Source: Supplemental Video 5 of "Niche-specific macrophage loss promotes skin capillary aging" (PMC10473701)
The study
The authors use non-invasive two-photon microscopy in live, anaesthetised mice to image the macrophages and the superficial capillary network of the hind paw (plantar) skin, and ask how these macrophages relate to capillary function over the animal's life.

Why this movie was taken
It is part of the description of unperturbed skin, with no injury made. The mouse is Cx3cr1-CreER; R26-mTmG. Tamoxifen makes Cx3cr1-expressing macrophages switch from membrane tdTomato to membrane GFP, so macrophages are green and capillaries are red (tdTomato). White is the label-free third harmonic signal, used to follow red blood cells. The text describes such recordings in 2-month-old mice; the matching figure gives one tamoxifen dose at 1 month. Single panel, upper dermis; the printed clock runs from 0 to 130 min over 27 frames, about 5 min apart. Scale bar 50 µm.

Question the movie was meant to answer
How does red blood cell flow in individual capillary segments behave over time, and does it differ between segments with and without an associated macrophage?

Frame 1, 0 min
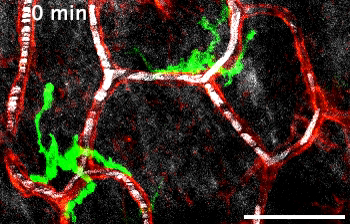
The superficial capillary plexus of plantar skin supplies the upper dermis and the overlying epidermis, which has no vessels of its own. Its endothelial tubes, outlined by membrane tdTomato, are only about as wide as a red blood cell, so the cells pass in single file. Because the segments join in a mesh, flow can reroute at junctions, and one segment can stall while its neighbours keep flowing.

Cx3cr1-lineage macrophages, marked by membrane GFP after recombination, live among these vessels. Here one spreads its body and processes over a capillary junction and sends a long, bulb-tipped process into the matrix; another lies along a segment and around its branch point. Other segments, including the outer loop on the far side of the second macrophage, have no labelled macrophage on them, giving an internal comparison, although an unrecombined macrophage would be missed.

Most segments contain red cells now: third harmonic signal fills their lumens as dashes or near-continuous columns. The upper part of that outer loop is nearly empty, with an intact wall, so it may be carrying plasma or have been caught between cells. One frame cannot separate moving from stalled cells; repeated imaging will test whether each segment stays perfused, and whether macrophage contact matters.

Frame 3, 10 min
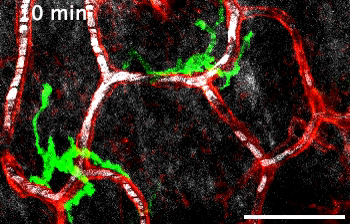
Blood is still moving through most of this network. Because red cells pass in single file, a segment's filling changes as cells and plasma gaps go by, and here the pattern is redrawn within minutes. In the segment crossed by the first macrophage, the stretch beneath the cell holds little third harmonic signal at 5 min and regains some by 10 min, while the column upstream or downstream of it becomes nearly continuous. The unlabelled diagonal segment goes from an evenly spaced row of cells to a sparse one at 5 min, then to groups bunched mainly at its far end. So brief emptying occurs with or without a visible macrophage, probably reflecting uneven sharing of cells at branch points.

The outer loop behaves differently: its upper part stays almost empty, with only a faint spot at the bend that fades by 10 min, and a small patch of signal midway down stays in about the same place at all three times. That fits a stalled cell, though three snapshots cannot prove it. The limb joining the loop to the diagonal still exchanges cells, since its contents differ each time.

Both macrophages keep their bodies on the same vessels. The second one's faint matrix process gains a bend and a new arm, suggesting local probing, unless it moved into focus.

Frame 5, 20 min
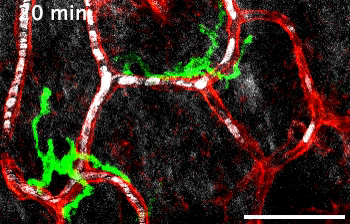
Red cells are becoming scarce on the side of the network without labelled macrophages, while most macrophage-associated segments stay supplied. The limb joining the outer loop to the diagonal segment held a near-continuous column at 10 min. By 15 min it is mostly clear except for one bright plug about 11 µm long near the loop's branch point, and the plug is in the same place at 20 min. Together with the persistent patch in the outer loop, this suggests slow or stalled flow, but similar snapshots could still catch different cells. In the diagonal, the row of cells has been rearranged, so it probably still flows. The vessel below their junction has lost its last cells by 20 min, which may be only a gap between cells.

Beneath the second macrophage, the column fills at 15 min and breaks into separate cells by 20 min, consistent with continuing traffic. The limb above its branch point also opens wide gaps at 20 min, after being full at 15. Its matrix process now arches back toward the capillary, while both cell bodies stay put. The contrast fits macrophage-supported flow, but uneven branching could produce it too.

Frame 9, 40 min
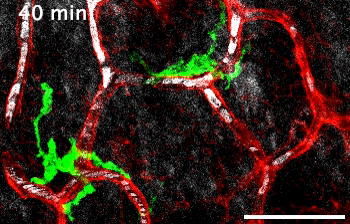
Red cells in the outer loop are stalled or nearly so, while the diagonal segment, which also has no labelled macrophage along most of its length, flows intermittently. The plug in the limb below the loop's branch point stays put until 25 min, shifts about 14 µm by 30 min, then creeps toward the diagonal's junction, covering roughly 20 µm in all. Capillary flow in brain is typically of the order of mm/s (PMC10495839), fast enough to clear this limb in well under a second, so the plug is probably nudged by small pressure differences. The patch midway down the loop holds its position. A smaller one at the bend, visible again since 20 min, shifts a few micrometres along the vessel before returning by 40.

The diagonal fills with cells at 25 min, empties at 30 and 35, and refills by 40. The vessel below follows the same pattern, so it probably receives its cells from the diagonal.

Macrophage-associated segments also fluctuate: by 40 min, signal drops in the vessel leading to the first macrophage and in part of the second macrophage's segment. Contact therefore does not guarantee steady filling. Both cell bodies stay anchored. The first macrophage's long process puts out a side branch at 25 min that is gone by 30, and the second's bulb-tipped arm, which reaches into the matrix enclosed by the loop, shortens by 40.

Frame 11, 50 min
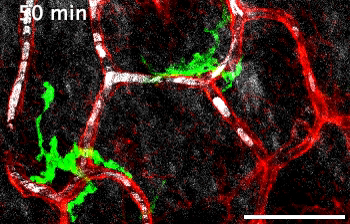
The stalled plug has finally left the limb below the outer loop, but steady flow has not returned. It sits beside the diagonal's junction at 45 min and is gone by 50, leaving an intact wall and no replacement cells. Pressure at the junction probably swept it out once it came close enough, although its exit fell between frames. The two patches higher in the loop hold their places, so that part remains stalled, and the cleared limb probably holds mostly plasma.

The diagonal keeps exchanging cells, with one left in its middle at 45 min and two by 50. The vessel below has none at either time, so its filling follows the diagonal's less closely than I suggested.

The vessel leading to the first macrophage and the segment beneath the second refill by 45 min, so their earlier drop was temporary. The limb above the second macrophage's branch point loses cells beside the macrophage at 45 min and thins to a narrow stream by 50, despite contact. Both cell bodies stay anchored. The second macrophage withdraws its bulb-tipped arm from the matrix inside the stalled loop, leaving little more than the base by 50 min, and its fainter arched process shrinks to a stub. The body stays bright, so general loss of focus is unlikely, though the arms could still have tilted out of plane.

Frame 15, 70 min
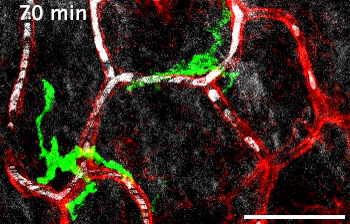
The outer loop stays stalled while blood keeps moving through its neighbours. Its two trapped patches have held position, and the limb below it, cleared at 50 min, has gained no red cells. The diagonal's cells are rearranged at every time point. At 65 min one sits at its junction with that limb, and cells appear lower in the vessel below at 55 to 65 min, so that vessel probably drains the diagonal. The pressure difference across the cleared limb is probably too small to draw cells in.

The narrow stream above the second macrophage's branch point was temporary: that vessel refills by 60 to 65 min and stays full. The vessel leading to the first macrophage thins at 60 min, refills at 65 and thins partly again at 70, so supply there is still uneven.

The second macrophage keeps its body in place but redirects its processes. Its arched matrix process is gone by 65 min, while a process extends along its capillary toward the next branch point from 60 min, clearest at 70. Its arm beyond the near branch point shrinks to about 60% of its area at 55 min. This fits local surveying of the vessel; no flow change clearly follows it.

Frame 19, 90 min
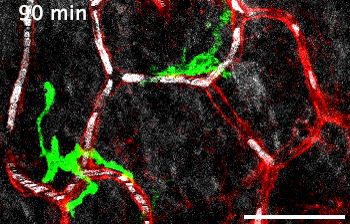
Red cells in the diagonal segment have probably stalled, so poor perfusion now extends beyond the outer loop. The diagonal was exchanging cells until 70 min, but from 75 min its upper part stays empty and a short train of cells remains at its lower end. The train edges into the junction at 80 min and is back by 85, which fits trapped cells rocking on small pressure shifts, although 5-minute sampling could miss replacement by similar cells. In the vessel below, the patch of cells sits a little closer to the junction by 85 to 90 min, so that vessel may not be draining steadily either. The loop's two patches remain fixed.

Segments touched by macrophages keep rearranging their cells. The unlabelled vessel feeding the branch point between the two macrophages also thins at 80 to 85 min and refills by 90, so flow without visible contact can recover.

The second macrophage keeps shortening its arm near the diagonal's entrance. That withdrawal began before the diagonal's upper part emptied and continues to 90 min, so its order fits either a lost contact that preceded the stall or an unrelated change. The process along its capillary also retreats, and by 90 min it extends a thin new process into the matrix. The first macrophage stays anchored but draws in the foot it had laid beside a neighbouring capillary, which keeps carrying cells.

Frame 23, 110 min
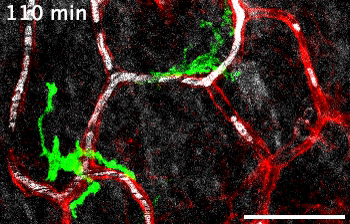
Red cells return to the diagonal segment, so its stall was temporary, or flow there had merely become very slow. The train stays at the lower end through 100 min. By 105 min a second group sits upstream of it, where the lumen had been empty, so these cells probably entered from the end near the second macrophage. At 110 min the junction is clear and the vessel below has lost nearly all its cells, which fits a flush downstream, though a group backing up the diagonal could look similar. The outer loop's two patches still hold their positions, and it remains stalled.

The limb above the second macrophage's branch point thins at 100 to 105 min, then fills completely by 110, another temporary dip despite contact. This macrophage withdraws its short arm near the diagonal's entrance by 100 min and re-extends it by 105 to 110. That coincides with the cells' return but does not show cause. Its new matrix process is longest at 95 min and shortens by 110.

The first macrophage keeps its body anchored and reshapes the tip of its long process. It also pulls its foot almost wholly away from the neighbouring capillary, and cells still fill that vessel, so losing this contact does not stop its supply within the interval.

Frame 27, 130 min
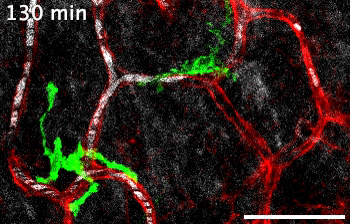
Blood flow resumes in the diagonal segment, and by the end only the outer loop has stayed stalled throughout. Cells sit at new positions along the diagonal from 115 to 125 min, and one appears in the vessel below at 125, supporting passage downstream. At 130 min both are empty, as red cells also become sparse in the limb above the second macrophage and vanish from its branch point. The diagonal probably empties because fewer cells reach its entrance, despite macrophage contact there. The loop's patch midway down has moved only about 2 µm in 130 min, and the one at its bend has been nearly fixed since 40 min.

The vessel leading to the first macrophage empties at 115 min and refills by 120. By 125 this macrophage re-extends its foot along the neighbouring capillary it had gradually left, and keeps it there at 130. That vessel carried cells throughout the absence, so the renewed contact is not rescuing flow.

Contact therefore does not prevent brief dips. The lasting stall without a labelled macrophage fits support for perfusion, but one field cannot separate that from network geometry.

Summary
Plantar capillaries carry red cells in single file, so each segment's supply depends on how branch points divide cells and plasma. Macrophages sit on some branch points and segments. Both macrophages keep their bodies on the same vessels for 130 min while reshaping their processes: the second withdraws its arm from the matrix inside the outer loop by about 50 min, and the first draws in a foot beside one capillary from about 60 min and restores it at 125.

Most segments keep exchanging red cells, with brief dips. The outer loop, without a labelled macrophage, holds one patch of cells almost fixed throughout and a second nearly fixed from 40 min. A plug in its lower limb moves about 20 µm, mostly between 25 and 30 min, and leaves by 50 min, but no steady flow follows, so removing that plug was not enough to restore perfusion.

The diagonal, unlabelled along most of its length, behaves differently. It flows intermittently until 70 min, probably stalls from 75 to 100 min, gains cells at 105 min and exchanges them until 125 min. It is empty at 130 min, when cells also become scarce at the second macrophage's branch point upstream. Macrophage-associated segments dip too, but they usually refill within 5 to 15 min.

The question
The movie answers this partly. Flow is uneven in time: most segments fluctuate over minutes, and one stays stalled for 130 min. The lasting stall is in the outer loop, which lacks a labelled macrophage (0, 20, 50, 90 and 130 min), and the diagonal's probable stall also lies mostly beyond macrophage contact (75 to 100 min). Segments touched by macrophages dip briefly (40 to 50, 100 to 105 and 115 min) and recover.

This supports an association, not a cause. Unlabelled vessels can flow throughout, as at the edge of the field beside the first macrophage, or recover, as in the vessel feeding the branch point between the macrophages (80 to 90 min). Contacted segments can empty, as at 130 min. The first macrophage's foot comes and goes without stopping flow in the vessel beside it. There are two macrophages in one connected network, 5-minute sampling misses fast flow, and unrecombined macrophages would be missed.

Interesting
1. Between its two trapped patches, the outer loop shows a faint lumen at 0 min that is hardly visible by 50, whereas the cleared limb keeps one. Lumen closure after lost flow, or early regression, could explain this; lumen collapse is a step in vessel pruning in zebrafish (PMC4401649). Confidence is low, because the loop's outer width falls no more than that of some perfused vessels, so a focus change could hide the lumen. A plasma dye, pericyte label and imaging over days would test this.

2. The second macrophage's bulb-tipped arm into the matrix enclosed by the stalled loop is long from 0 to 20 min, shorter by 40 and little more than its base by 50; the base then shrinks until 100. A spontaneous stall may therefore not attract this macrophage within two hours. In the study's laser-clot recording, by contrast, macrophage processes reach the clot by 30 min, but that site is also injured by the laser. Confidence is low to moderate, because the arm could leave focus. Deep z-stacks during spontaneous stalls would test it.

3. Red cells near the first macrophage form oblique stripes, clear at 90 min and seen through much of the movie, unlike the loop's compact patches. Motion during scanning probably makes these stripes, as moving cells are distorted in other third harmonic recordings (PMC4059650), so they may mark flowing segments within one frame. I am fairly confident; line scans would measure the velocity.

